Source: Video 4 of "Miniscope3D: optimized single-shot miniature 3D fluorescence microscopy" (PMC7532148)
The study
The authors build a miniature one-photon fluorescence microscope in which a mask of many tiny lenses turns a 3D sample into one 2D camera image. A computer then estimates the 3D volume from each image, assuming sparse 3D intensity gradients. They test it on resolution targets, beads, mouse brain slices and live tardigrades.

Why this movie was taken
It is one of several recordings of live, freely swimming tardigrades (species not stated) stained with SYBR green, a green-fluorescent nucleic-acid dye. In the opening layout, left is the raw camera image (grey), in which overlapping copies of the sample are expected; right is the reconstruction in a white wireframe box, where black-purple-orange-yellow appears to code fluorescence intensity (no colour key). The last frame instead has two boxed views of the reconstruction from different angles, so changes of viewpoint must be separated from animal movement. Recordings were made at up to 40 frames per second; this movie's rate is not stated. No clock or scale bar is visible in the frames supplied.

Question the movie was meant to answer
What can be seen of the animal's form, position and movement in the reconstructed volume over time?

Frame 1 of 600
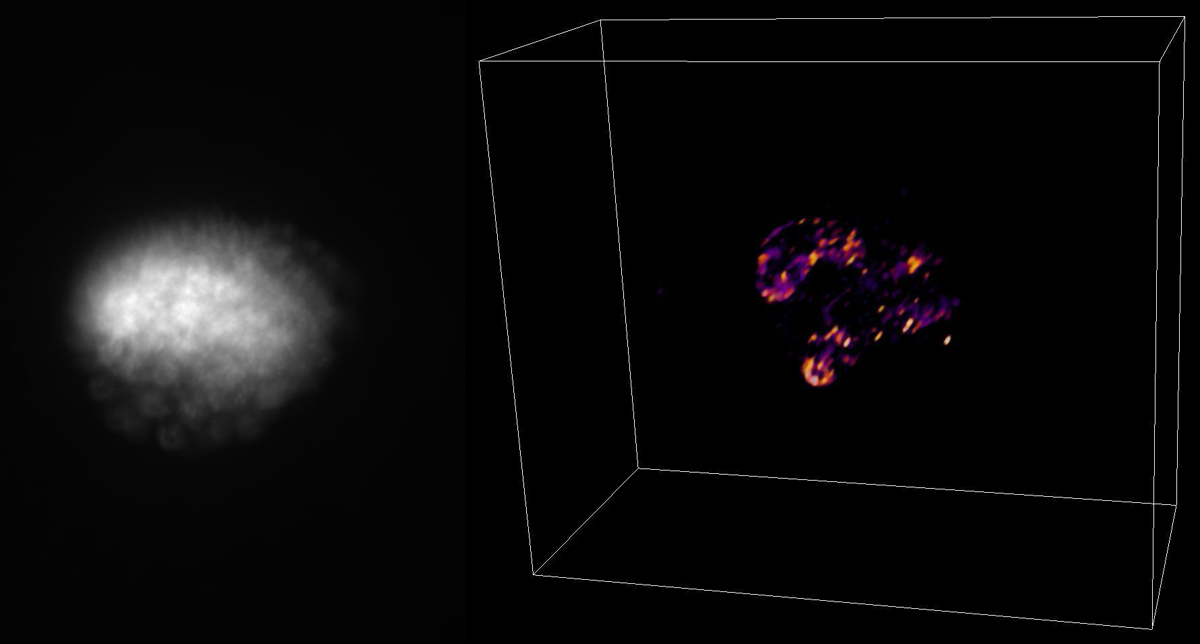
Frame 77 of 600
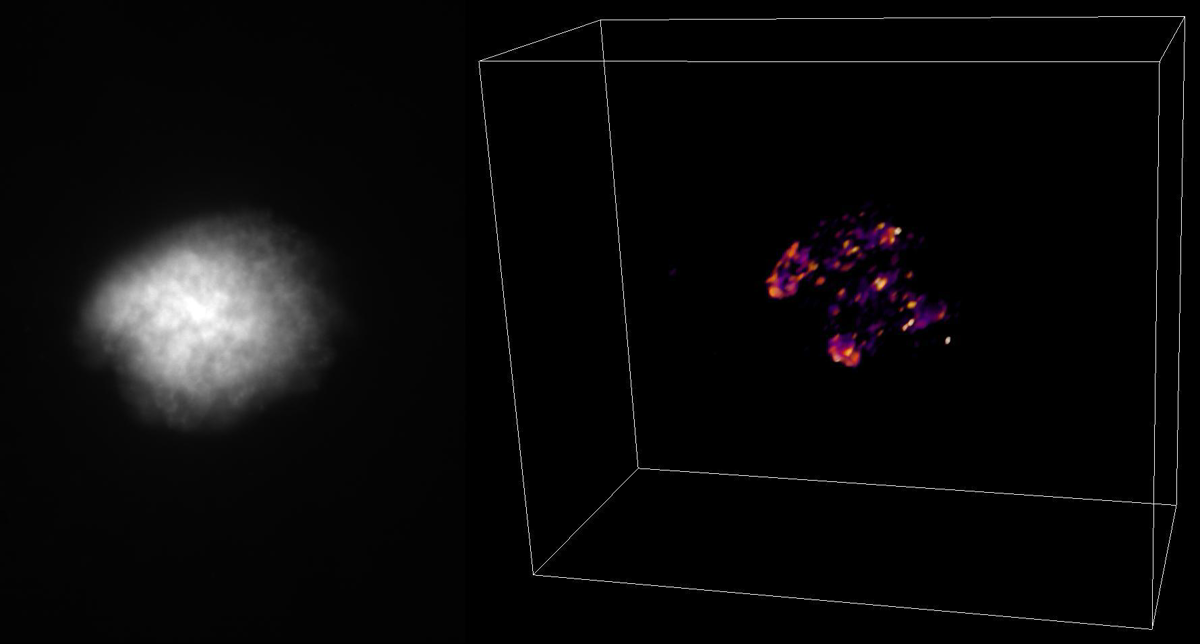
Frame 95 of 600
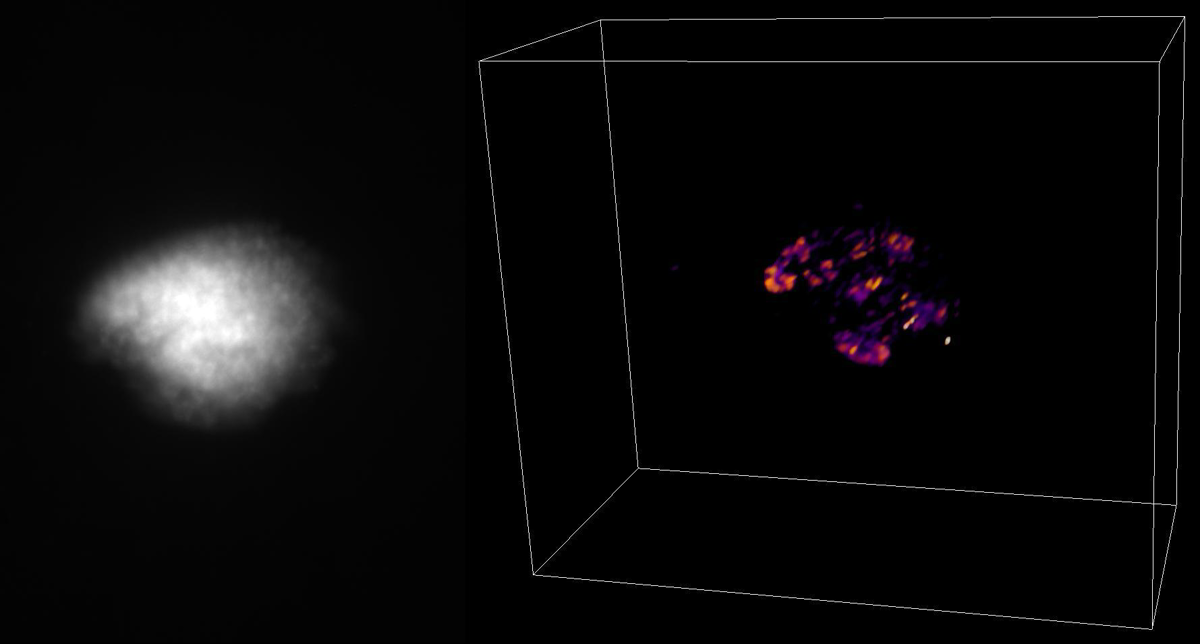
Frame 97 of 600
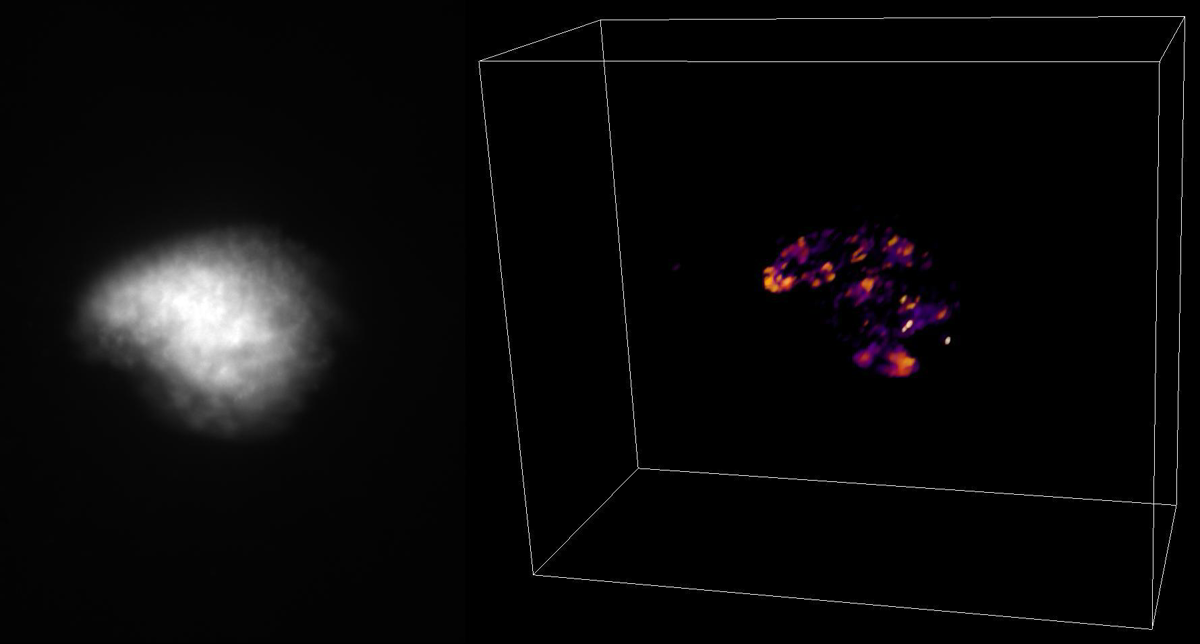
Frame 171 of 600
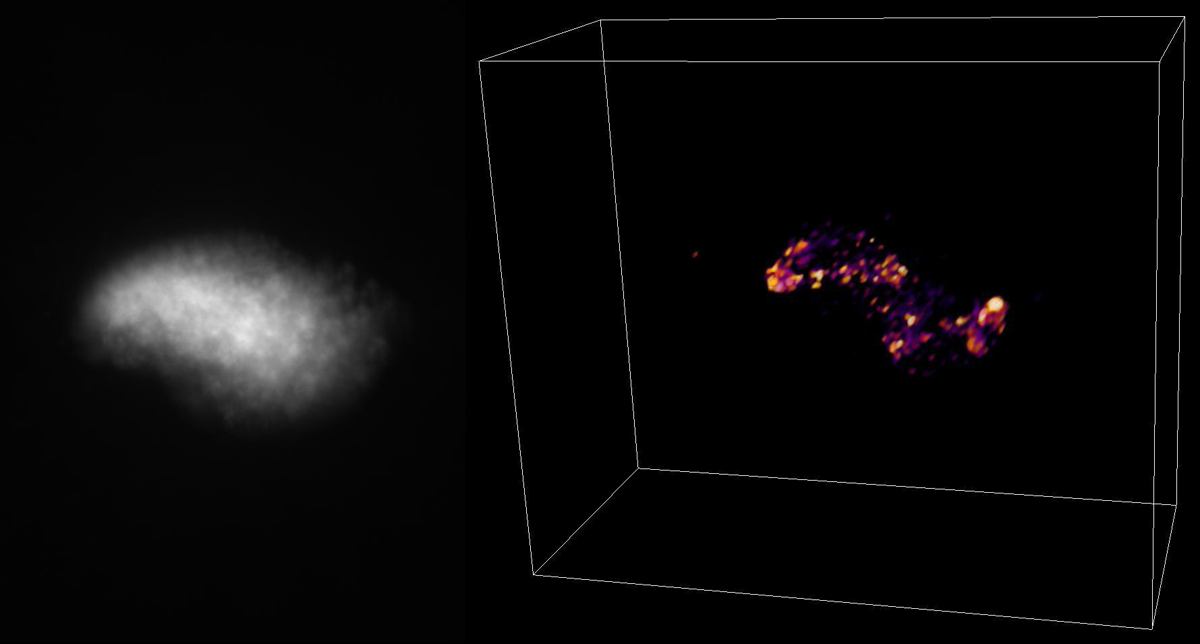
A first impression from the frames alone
A faint spot outside the body drifts slowly one way while the animal stays in place. Seen: the notes do not mention a very small, weak spot beyond the arc's tip. It recurs in many sampled frames of the first view (for example 1, 103, 171, 274) and more clearly in the replay (301, 359, 411, 428, 462, 496, 513, 547, 599). Across the replay it moves slowly upward and toward the arc, by roughly half the animal's visible width. The arc's tip shifts much less, in roughly the same direction. The spot does not follow the C-to-S change or the main snap. Inference: a small stained particle or microbe is carried by a slow flow, or swims or sinks. If it is passive and shares the animal's flow, the animal is not being carried with the water, which is independent support for the arc half being held. The slope of drift looks uneven and may stall near the main snap (513-530), but this is near reading precision.

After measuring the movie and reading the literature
Drifting specks suggest water creeping past a tardigrade
In one recording, two faint specks at different depths drift slowly in roughly the same direction while the tardigrade's near end moves much less and one bright point stays put, so the water was probably creeping past the animal; the best-seen speck also jumped during two of its fast jerks.

What could not be shown comes first. The drift was seen in one recording and in none of the four other tardigrade movies opened, of which only two could be measured. No clock, scale or gravity direction is given, so flow and sinking cannot be separated. A general link between body motion and speck motion failed in the raw images: neither camera copy alone exceeded its time-shifted null, and their mean did so only marginally.

The observation itself is sound. The speck is found in every frame and moves about 92 pixels in 299 frames. Two copies of it in the raw camera image follow the same path, with correlations of 0.997-0.999, so the reconstruction did not invent it. The second half of the movie replays the first and is not a repeat.

A bright point beside the animal stays within about a tenth of a pixel for 98 frames, which argues against stage or camera drift, though there is only one such point. A second, dimmer speck also moves right and up. Box-corner calibration puts it near the front of the volume (0.05), the first at 0.52-0.57, the arc tip near 0.75 and the motionless point near 0.81. Two of two drifting specks sharing a direction favours moving water over swimming. But the second climbs more steeply, their depth drifts are opposite, and the first briefly backs up, so no single uniform current fits.

The first reader said the speck ignores the snaps. Its largest sideways steps fall at recording frames 38-39, 228 and 233, and at 228-233 it goes back and forward with the arc tip. That contradicts the reader for those two events. Of the 15 frames with strongest body motion, however, only seven have a clear step, and several give none. In the reconstruction the overall correlation is 0.42, but the motionless point shows 0.22 as well, so part is jitter.

Is the arc half held? The tip moved (+17,+2) pixels against (+63,-59) for the speck, so it was not carried with the speck's water. Yet it lies deeper, near the motionless point, where water may be almost still. Attachment, resting on a surface and still water all remain possible. The reader's own refutation condition, a different layer, is largely met.

The tardigrade figures and supplement pages 3-5 contain nothing on specks or flow. Nearest opened work is a 2D study of tardigrade walking. Drifting debris is ordinary; what remains is a caution about 'freely swimming' and a tentative tracer idea.

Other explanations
1. Ghost or fixed pattern: under 1%; raw copies move with A.
2. Stage or camera drift: about 5%; against it the motionless point (SD 0.12 px). Residual: only 1 such point, and a sensor defect was not excluded in raw.
3. Settling or rising under gravity: about 15%; two specks with like direction fit this too; opposite z drift and the steps at two jerks are not explained by it alone.
4. Active swimming by A: about 8%; against, two specks share direction and 2 jerks coincide with steps; for, an uneven path.
5. Holding by claws versus resting on a surface or near-still water: a question about the animal, not decided by the specks.

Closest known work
Nearest opened: PMC11410187 (passages): tardigrades walking on agarose, losing grip at high concentrations, filmed while stage movement was minimised. Same: concern with grip and a still background. Differs: 2D leg tracking, no water tracers in the passages read. PMC7532148 (passages and figures): same movie, no use of specks. Seen only as search openings: PMC3304323 (flow around an artificial cilium), PMC13579600 (particle velocimetry of a sea angel). Left as new: only that incidental specks can be followed in 3D beside a tardigrade. No tardigrade flow study turned up in five searches, which match titles and abstracts only.

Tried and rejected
The wider claim that A responds to body motion in general was narrowed to two events after the raw-copy test and the static-point control. First tracks of particle 2 and the motionless point locked onto box lines or the wrong window, redone in checks. A's side-view depth by brightness matching gave box-line pixels; its depth rests on two views. Component-based tip and centroid failed, replaced in a check. Raw tracks of particle 2 are quantised by compression. Raw copies of A are lost in body glare after about frames 217 (copy 2) and 250 (copy 1). First speck searches in Videos 2 and 3 found box lines, redone in a check.

